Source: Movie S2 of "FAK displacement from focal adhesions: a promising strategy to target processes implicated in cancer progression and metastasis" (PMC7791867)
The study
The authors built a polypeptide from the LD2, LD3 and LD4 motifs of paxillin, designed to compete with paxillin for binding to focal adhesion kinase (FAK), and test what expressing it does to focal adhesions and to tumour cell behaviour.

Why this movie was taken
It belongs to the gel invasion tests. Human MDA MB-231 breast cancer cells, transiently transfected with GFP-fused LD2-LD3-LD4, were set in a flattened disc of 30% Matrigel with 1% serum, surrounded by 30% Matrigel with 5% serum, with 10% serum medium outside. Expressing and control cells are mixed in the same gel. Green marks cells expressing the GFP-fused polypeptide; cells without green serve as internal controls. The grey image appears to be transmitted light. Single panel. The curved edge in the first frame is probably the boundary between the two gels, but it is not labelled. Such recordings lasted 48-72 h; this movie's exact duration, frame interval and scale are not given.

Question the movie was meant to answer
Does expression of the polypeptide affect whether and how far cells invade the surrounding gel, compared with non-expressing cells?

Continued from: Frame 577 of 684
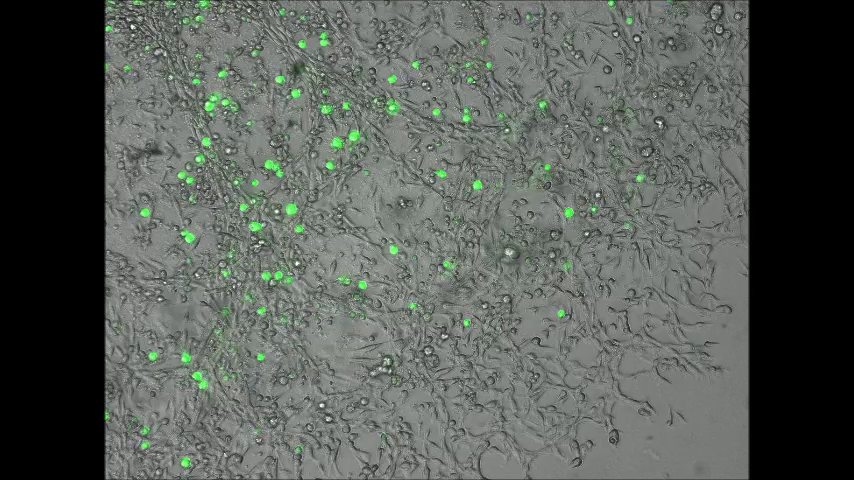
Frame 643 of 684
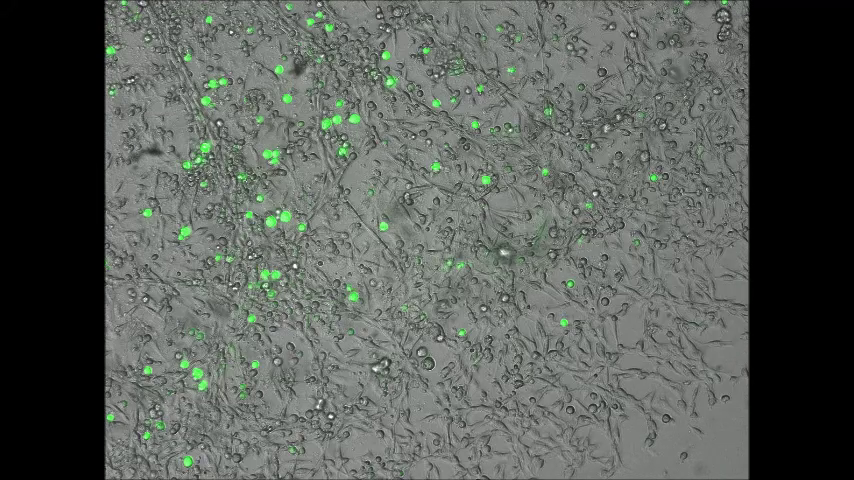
Cells without visible GFP are changing the front from looped chains into a denser field of short, mostly separate spindles. The loops break up early, then their gaps fill as the front advances, so lasting chain tension is evidently not required. Several cells now lie singly ahead, some of them round, probably between grips, dividing or failing to anchor. Non-expressing cells are also rounding inside the disc, so roundness alone does not report the polypeptide.

No bright expresser appears among the leading spindles. Measured against the original edge, one bright round expresser and one dimmer round one now lie about two cell diameters beyond it, and a small weak one at the lower front has travelled about twice as far. These keep a net outward motion without elongating, so carriage by the crowd or weak rounded migration both remain possible. The largest round expresser only wavers after its earlier outward move, then dims or leaves focus. Another, behind the upper front, shifts outward about a cell diameter. Deeper inside, two round expressers gradually draw together and stay paired, consistent with being gathered by contracting neighbours. Weak FAK-dependent traction still fits, but poor health remains an alternative.

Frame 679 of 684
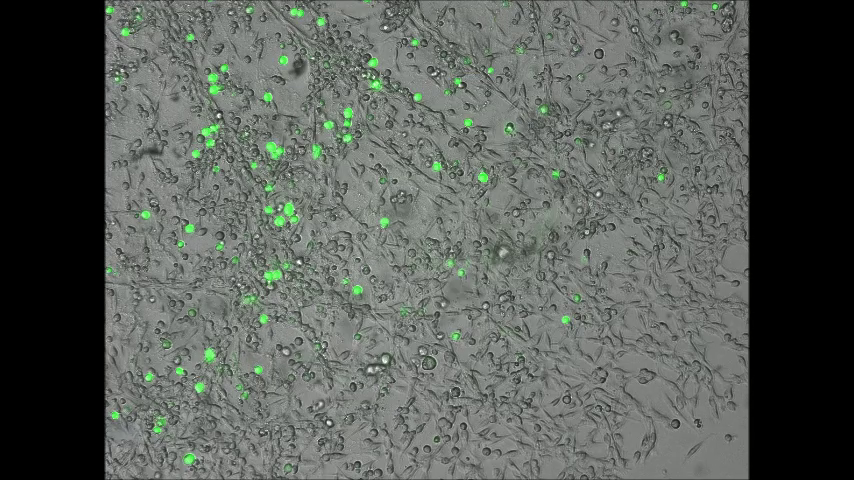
Cells without visible GFP have nearly filled the gel in view, with short spindles packing the middle front and a lone spindle ahead in the last open corner. Many non-expressing cells behind them are round, so advance continues while individual cells lose grip, divide or fail.

Bright expressers still do not lead. Several in the upper interior drift inward by one to two cell diameters, and a loose group beside the bundle gradually rearranges into a line along it, as if gathered by contracting neighbours. One of these becomes angular late, so some shape change remains possible. Near the front, one small round expresser moves outward by one to two cell diameters and passes the original boundary; the bright round one already across holds its place about two diameters beyond it, and a dimmer one fades from view. A small weak round expresser lies farther out at the lower front.

In this gel, strongly expressing cells lag clearly, consistent with the polypeptide limiting FAK-dependent adhesion and traction. However, they began as a mostly round minority, some GFP fades or leaves focus, and no GFP-only cells are shown, so transfection stress could contribute.

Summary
MDA-MB-231 cells invade by extending protrusions, gripping matrix through integrins, pulling with actomyosin and releasing old adhesions. The polypeptide should compete with paxillin for FAK and disturb this cycle; elsewhere, FAK knock-down cut the mean invasion depth of this line in collagen from about 124 to 32 µm (PMC5311912). The movie holds each of 114 exposures for six frames; an even 48-72 h recording would put frame 217 at about 15-23 h.

Through frame 127, non-expressing spindles spread to the rim, where round cells gathered into clumps. The first cells crossed by frame 217; some clumps later opened into spindles. Multicellular strands formed by 313, looped networks around 451-487, and a denser field of mostly separate spindles by 643. By about 651 the foremost tips were near 19 round-cell diameters beyond the original edge. Interior spindles gathered into bundles beside widening clearings, probably through collective contraction.

Bright expressers stayed mostly round. One first crossed the edge by 487, slipped back by 535, then reached about two diameters beyond it. Weak expressers went farther: one elongated cell crossed around 361-367 and lay three to four diameters out by 451.

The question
The movie answers partly. Strongly expressing cells invade much less far: GFP-free spindles lead throughout, while the farthest clearly bright expresser ends about two diameters out and round. Invasion is therefore reduced in bright cells, not abolished, and carriage by neighbours could account for some of it. Weakly GFP-positive spindles enter the gel among the followers but do not lead, suggesting that dose matters. This fits impaired FAK-dependent adhesion and traction, but FAK and adhesions were not imaged. Expressers began as a mostly round minority away from the leading positions, faint GFP declines late, unlabelled cells may include weak expressers, and no GFP-only control excludes transfection stress. Rounding is not a specific sign of lost FAK signalling: kinase-dead FAK fibroblasts were very elongated in dense 3D matrix (PMC5311912).

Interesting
1. The front alternates between strands, loops and single cells (313-643). Contacts may be temporary aids, with leaders aligning or opening matrix for followers. The switching is clear; its cause is a guess. Image labelled Matrigel alongside tracked cells, and inhibit proteases or cell-cell contacts.

2. Expressers deep in the disc drift inward and line up along bundles, while those near the rim drift outward without elongating (especially 535-577). Non-expressing neighbours may transport poorly adherent cells, which would confound distance measurements. I am moderately confident of the opposed drifts, less of passive transport. Embed beads and fixed cells, map displacement, and inhibit myosin II.

3. Expression level may set a reversible threshold: faint cells spread and some invade (283-541), and two bright cells became spindle-shaped by 487, at least one rounding later. The authors' video abstract reports dose-dependent loss of FAK from adhesions, and expressing HeLa cells in their companion movie can spread and round again. Confidence is moderate for the link with brightness, low for its cause, because focus, division, stress and fading also alter signal or shape. Use inducible expression with GFP-only and non-binding controls, a death reporter and per-cell tracking.

